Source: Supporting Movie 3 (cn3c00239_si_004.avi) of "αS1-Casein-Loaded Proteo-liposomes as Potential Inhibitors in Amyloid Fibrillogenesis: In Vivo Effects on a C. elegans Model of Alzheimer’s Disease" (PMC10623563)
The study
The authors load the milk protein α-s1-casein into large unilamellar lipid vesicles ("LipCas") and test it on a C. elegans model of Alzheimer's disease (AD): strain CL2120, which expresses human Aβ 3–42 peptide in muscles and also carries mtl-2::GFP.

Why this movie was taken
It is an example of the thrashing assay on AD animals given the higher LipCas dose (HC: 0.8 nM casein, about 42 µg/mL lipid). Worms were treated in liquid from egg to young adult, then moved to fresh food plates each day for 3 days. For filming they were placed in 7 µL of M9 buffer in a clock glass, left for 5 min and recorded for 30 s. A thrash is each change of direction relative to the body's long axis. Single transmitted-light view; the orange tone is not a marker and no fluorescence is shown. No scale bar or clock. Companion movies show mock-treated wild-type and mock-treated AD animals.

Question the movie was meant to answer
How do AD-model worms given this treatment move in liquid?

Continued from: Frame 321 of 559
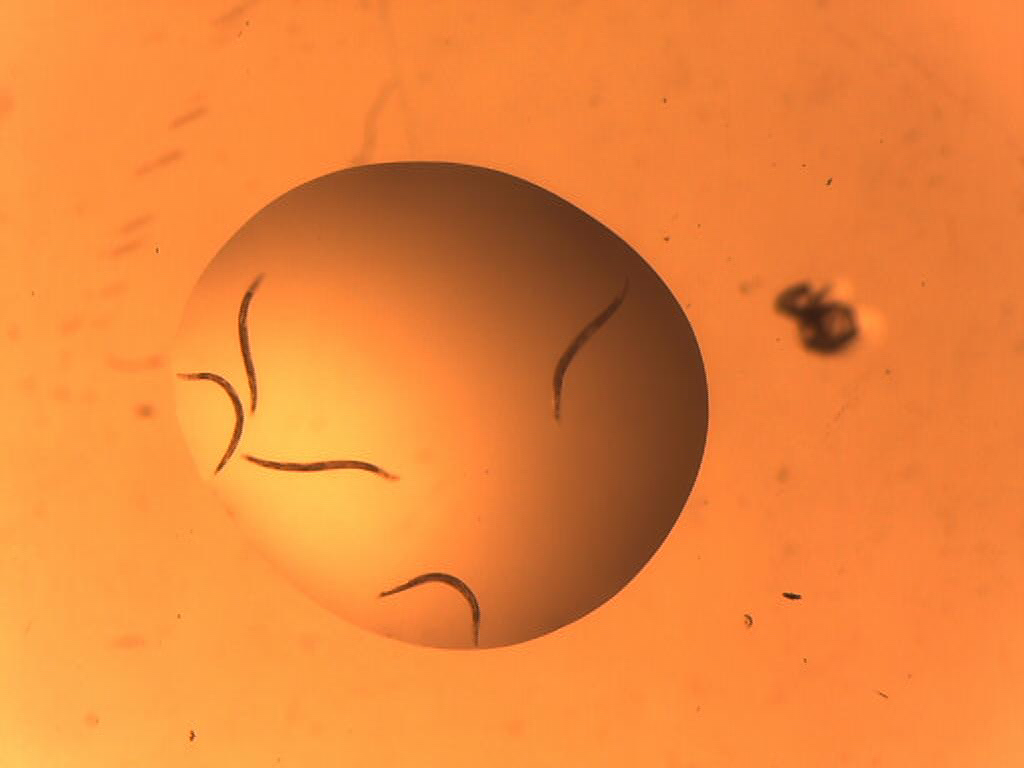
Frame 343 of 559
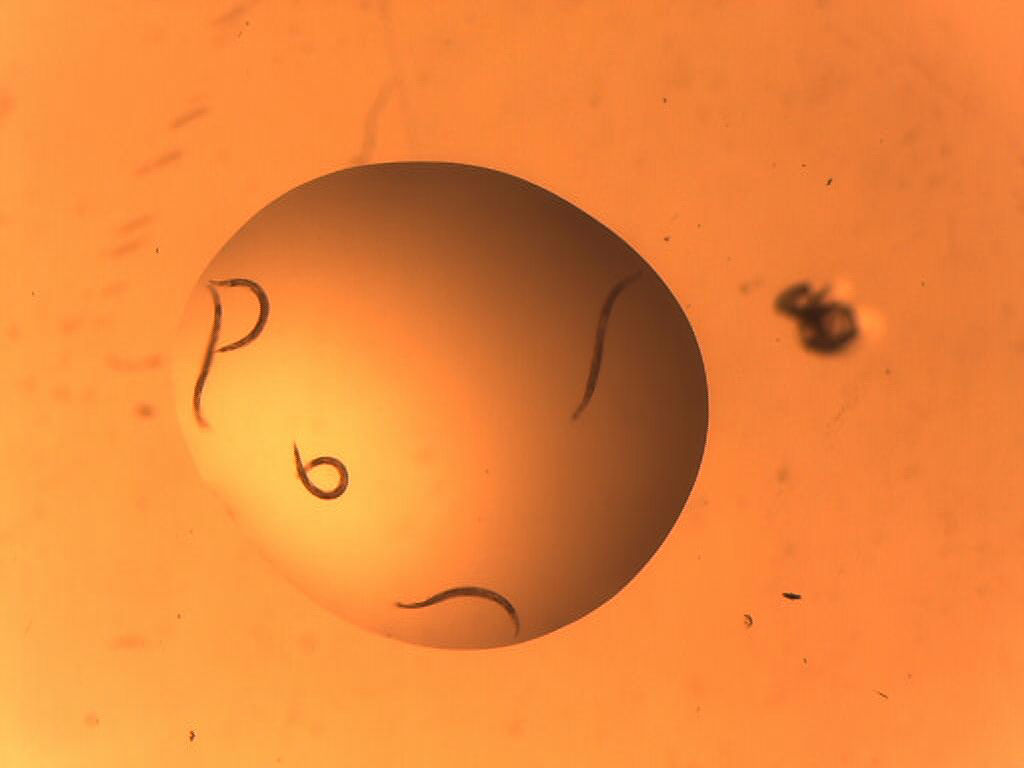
The lower worm of the left-hand pair is coiling again, and this time the order of contraction is clear. After only a slight opposite bend at about frames 322–325, one end, probably the head, hooks by 326, the curl rolls into a tight ring by about 336, and the ring then widens to take in most of the body while the straight remainder shortens. A one-sided contraction spreading along the body fits an omega-like turn better than random cramping. The midbody does not reverse for about 18 frames (roughly a second if the recording fills 30 s), and the coil is still closed, so its release remains to be seen.

The upper worm now makes a clear C in the formerly weak direction, which argues against fixed muscle weakness on that side; its deep bend recurs in about 13–15 frames. The far-edge worm repeats its sequence in 14–15 frames and the lowest in 12–13, so their motor rhythms remain separate. The edge worm also keeps reversing despite meeting its neighbour, and Aβ-expressing muscle shows no obvious slowing.

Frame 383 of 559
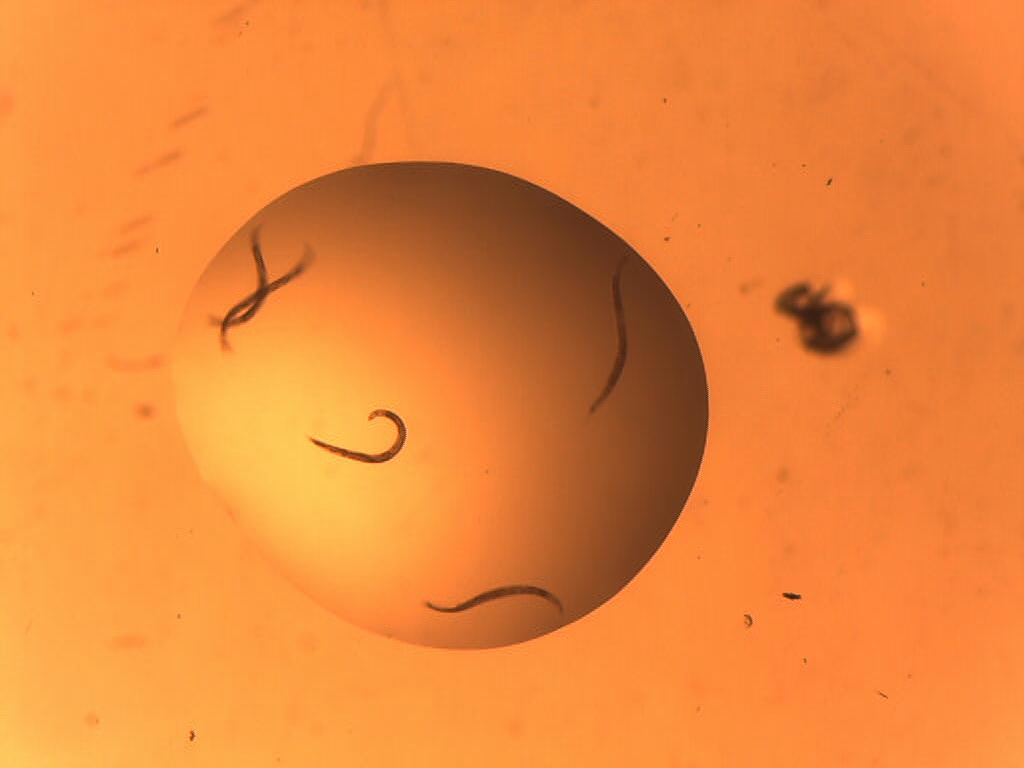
The coiling worm releases its ring and bends fully the other way within 7 frames, so both sides of its body-wall muscle still work, and the missing opposite bend is now seen. It then repeats a lopsided cycle: a hook forms at the presumed head end, deepens to a closed ring by about frame 363, moves toward the other end as the body opens by 371, and gives way to a shallower opposite bend before the same hook returns after about 25 frames (roughly 1.3 seconds if the recording fills 30 s). This orderly travelling wave looks less like cramping than slow, one-side-biased swimming or repeated turning, probably from unequal dorsal-ventral motor drive. A mild muscle bias remains possible. Deep coils probably lower its thrash count.

The far-edge worm keeps a 14-frame rhythm, about 2.7 direction changes per second. The lowest worm alternates without a break on a cycle of about 13–15 frames, but it holds the arch for 8–10 frames and the U for only about 5, so a milder one-sided bias exists in steady swimming too. The upper and edge worms stay entangled, yet both keep changing bend, so none shows paralysis.

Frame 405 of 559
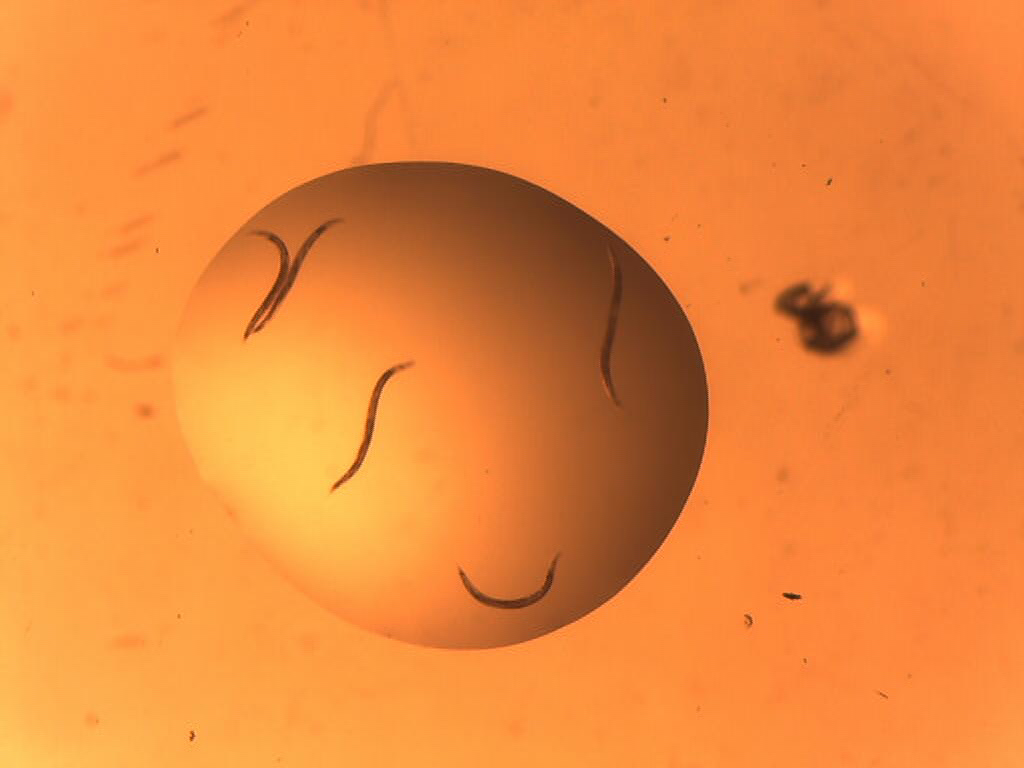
The coiling worm runs through another one-sided turn, its longest yet, and again ends it by relaxing promptly, so its contraction is slow to build but not stuck. The bend sets in at about frame 377 and tightens over roughly 10 frames; the hook at the presumed head end rolls inward, and the body stays curled, as a closed ring by about 396, until 402. The tip then swings clear, and by 404–405 the worm is a nearly straight, shallow S. Tightening takes about half a second if the recording fills 30 s, the curl lasts over a second, and release takes only 0.1–0.2 s. The quick opening probably combines loss of one-sided muscle drive with elastic recoil of the pressurised body and some opposite-side contraction, which the S suggests; it may also simply be the travelling bend running off the tail. This costs the worm several thrashes without showing paralysis.

The lowest worm flips from arch to U every 5–8 frames without a break, close to three direction changes per second. The far-edge worm keeps its 13–14-frame rhythm. The crossed pair keeps bending too; their closed outlines come from two opposing curves, not one coiled animal.

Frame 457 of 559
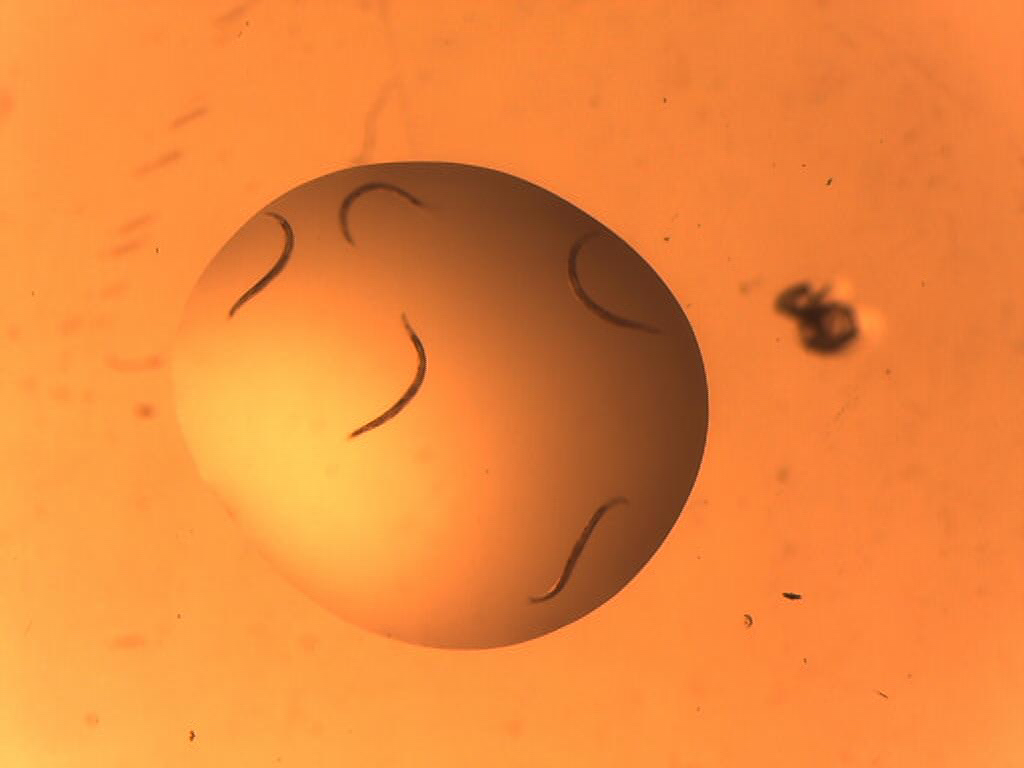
The coiling worm, now in the centre of the drop, stops coiling and alternates: it bends the opposite way at about frames 407–413 and again at 423–429, with only open hooks toward its habitual side between, so its one-sided turning looks like an episodic motor state. It then hooks toward the habitual side, straightens by 439, makes a strong C the opposite way by 448 and is back on the habitual side by 457. Six reversals in about 50 frames (2.3 per second if the recording fills 30 s), with good shortening on both sides, weaken the idea of a fixed muscle bias. Its body looks short at 448, probably because part of it bends out of the image plane.

The lowest worm alternates U and arch on an 11–13-frame cycle while its long axis swings up along the drop's edge, so its thrashing also reorients it. The left-hand pair disentangles, both bending each way about every 6 or 7 frames. The far-edge worm keeps a 12–15-frame cycle. None shows paralysis or obvious fatigue.

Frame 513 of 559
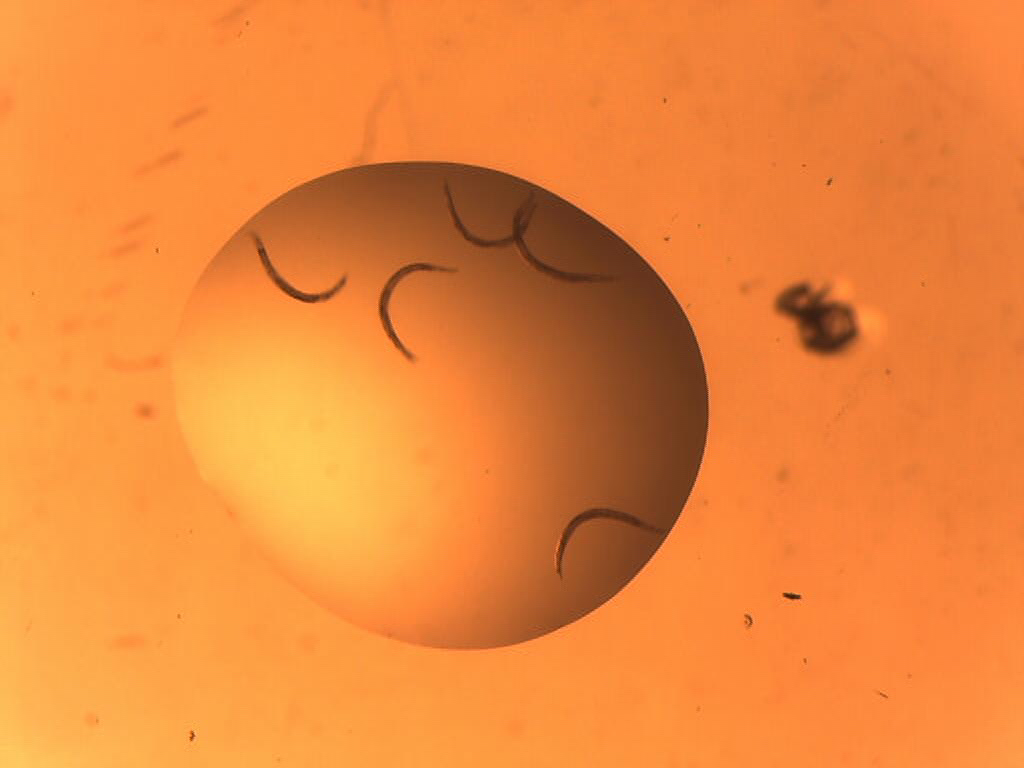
All five worms still alternate contraction on the two sides of the body this late in the recording, so Aβ-expressing muscle has not run down. Their rhythms have shifted in opposite directions. The worm near the upper far edge, the same far-edge animal as before, reverses six times in 56 frames on a 17–19-frame cycle, about two direction changes per second if the recording fills 30 s. That is slower than its recent 13–14 frames but close to its 16–17 of frames 60–150, so it drifts up and down rather than simply tiring. The lowest worm also slows, to cycles of about 14–20 frames, holding the arch longer than the U.

The coiling worm speeds up instead, from a cycle of about 15 frames to 11, making strong Cs both ways without closing a ring. This strengthens the case that its turning was an episodic motor state, not a fixed muscle bias. The left-edge worm hooks deeply, then bends the opposite way within 9 frames, so deep curls are not peculiar to one animal.

Thrashing also moves the worms: the top worm drifts along the edge until it crosses its neighbour, while both keep bending.

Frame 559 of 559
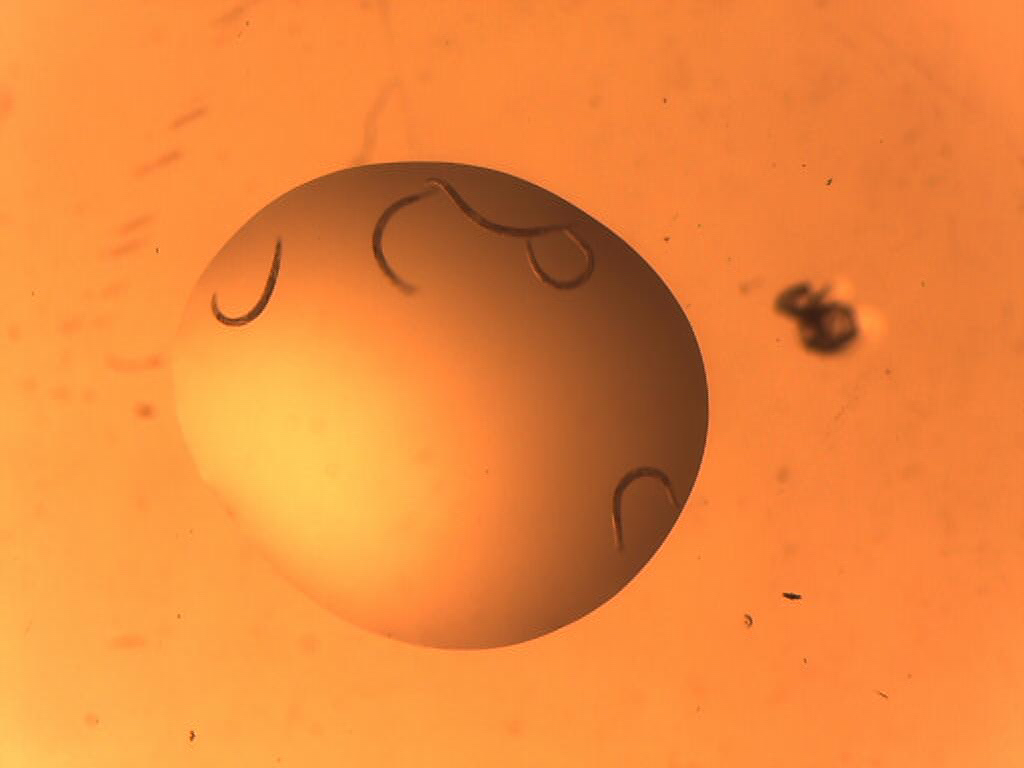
All five worms are still thrashing at the last frame, so motor neurons and Aβ-expressing muscle have kept working throughout, with no paralysis. The worm at the lower far edge, the former lowest worm, flips between arch and U six times in 46 frames, 2.4 per second if the recording fills 30 s. Its cycle of 15–17 frames is slower than the 11–13 it kept around frames 390–450, and the left-edge worm has slowed slightly too, from about 13–14 to 14–18. The former coiling worm, however, holds a fast 11–12-frame cycle, over three direction changes per second, with open Cs both ways. Late tiring is therefore possible in single animals but is not general.

The left-edge worm curls deeply both ways.

The crossed top pair bends together at first (both U, arch, then U), but opposes by frame 544. Just before meeting, one cycled in about 11–14 frames and the other in 17–19, so they would drift in and out of step by chance; contact coupling is possible but not needed.

The movie shows preserved swimming with intermittent turns; whether LipCas improved it needs the mock-treated worms' counts.

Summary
Five Aβ-expressing worms swim in a drop of M9 by contracting dorsal and ventral body-wall muscle in turn, and each bend travels from one end of the body to the other. As known from other work, cholinergic motor neurons excite one side, GABAergic neurons relax the other, and proprioceptive feedback helps carry the bend along. All five were bending both ways by frame 53. Between turns a full cycle took mostly 10–18 frames, about two to 3.5 direction changes per second if 559 frames span 30 s. Rhythms differed between worms but also drifted within each: the far-edge worm went from about 12 frames to 16–17, back to 13–14 and then to 17–19.

One-sided turns interrupted this rhythm. The lowest worm coiled from about frame 126 to 186, then resumed. The far-edge worm curled repeatedly toward one side, without a midbody reversal from about 154 to 262, made an omega-like turn by 287 and was alternating again by 305. A worm of the left-hand pair coiled repeatedly between about 278 and 403, yet made open bends both ways from 407. Crossed worms kept bending. All five were still thrashing at frame 559, with no paralysis and no general fatigue: unobstructed worms averaged about 2.7, 2.0 and 2.6 reversals per second in successive thirds.

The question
The movie answers partly. It shows clearly how these five worms move: they thrash vigorously with deep, alternating bends, averaging about 2.5 direction changes per second when uncoiled and uncrossed, broken by turns or bouts of turning that last from about half a second to several seconds, and they continue to the end. Frames 97–121 show steady alternation, 145–195 and 321–405 show coiling and release, and 513–559 show thrashing persisting late. Counted the same way, the companion movie that file order marks as mock-treated AD gives about 1.8 per second, and mock-treated wild type about 3.0, if each lasts 30 s. That order would fit improved swimming, but with one drop of about five worms each, and coiled or crossed worms left out, it cannot show that LipCas caused it. No movie reports Aβ itself.

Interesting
1. One worm repeatedly curled toward the same side (frames 287–405), then bent strongly both ways (407–457). This probably reflects an episodic, one-sided motor state rather than fixed muscle weakness; fairly sure, because mock-treated wild-type worms in the companion movie also close into rings and reopen. Track curvature in treated, mock-treated and wild-type worms, with calcium imaging of dorsal and ventral muscle.

2. Coils closed more slowly than they opened: in this worm the body took 4–10 frames to curl up and 2–4 to straighten, in the far-edge worm 10–12 and about 5–6. Elastic recoil may assist active opposite-side contraction, or the bend may simply run off the tail. The asymmetry is fairly clear in these two worms, its cause a guess. Compare release speed in GABA-deficient (*unc-25*) and cuticle mutants, or with optogenetic silencing of motor neurons.

3. The crossed top pair bent together late in the movie, then opposed each other by frame 544. Contact may briefly couple their rhythms, but their cycles differed before they met (about 11–14 and 17–19 frames), so chance is likelier; low confidence in coupling. Measure phase differences in many isolated and touching pairs, including touch-insensitive (*mec-4*) and proprioception-defective mutants.

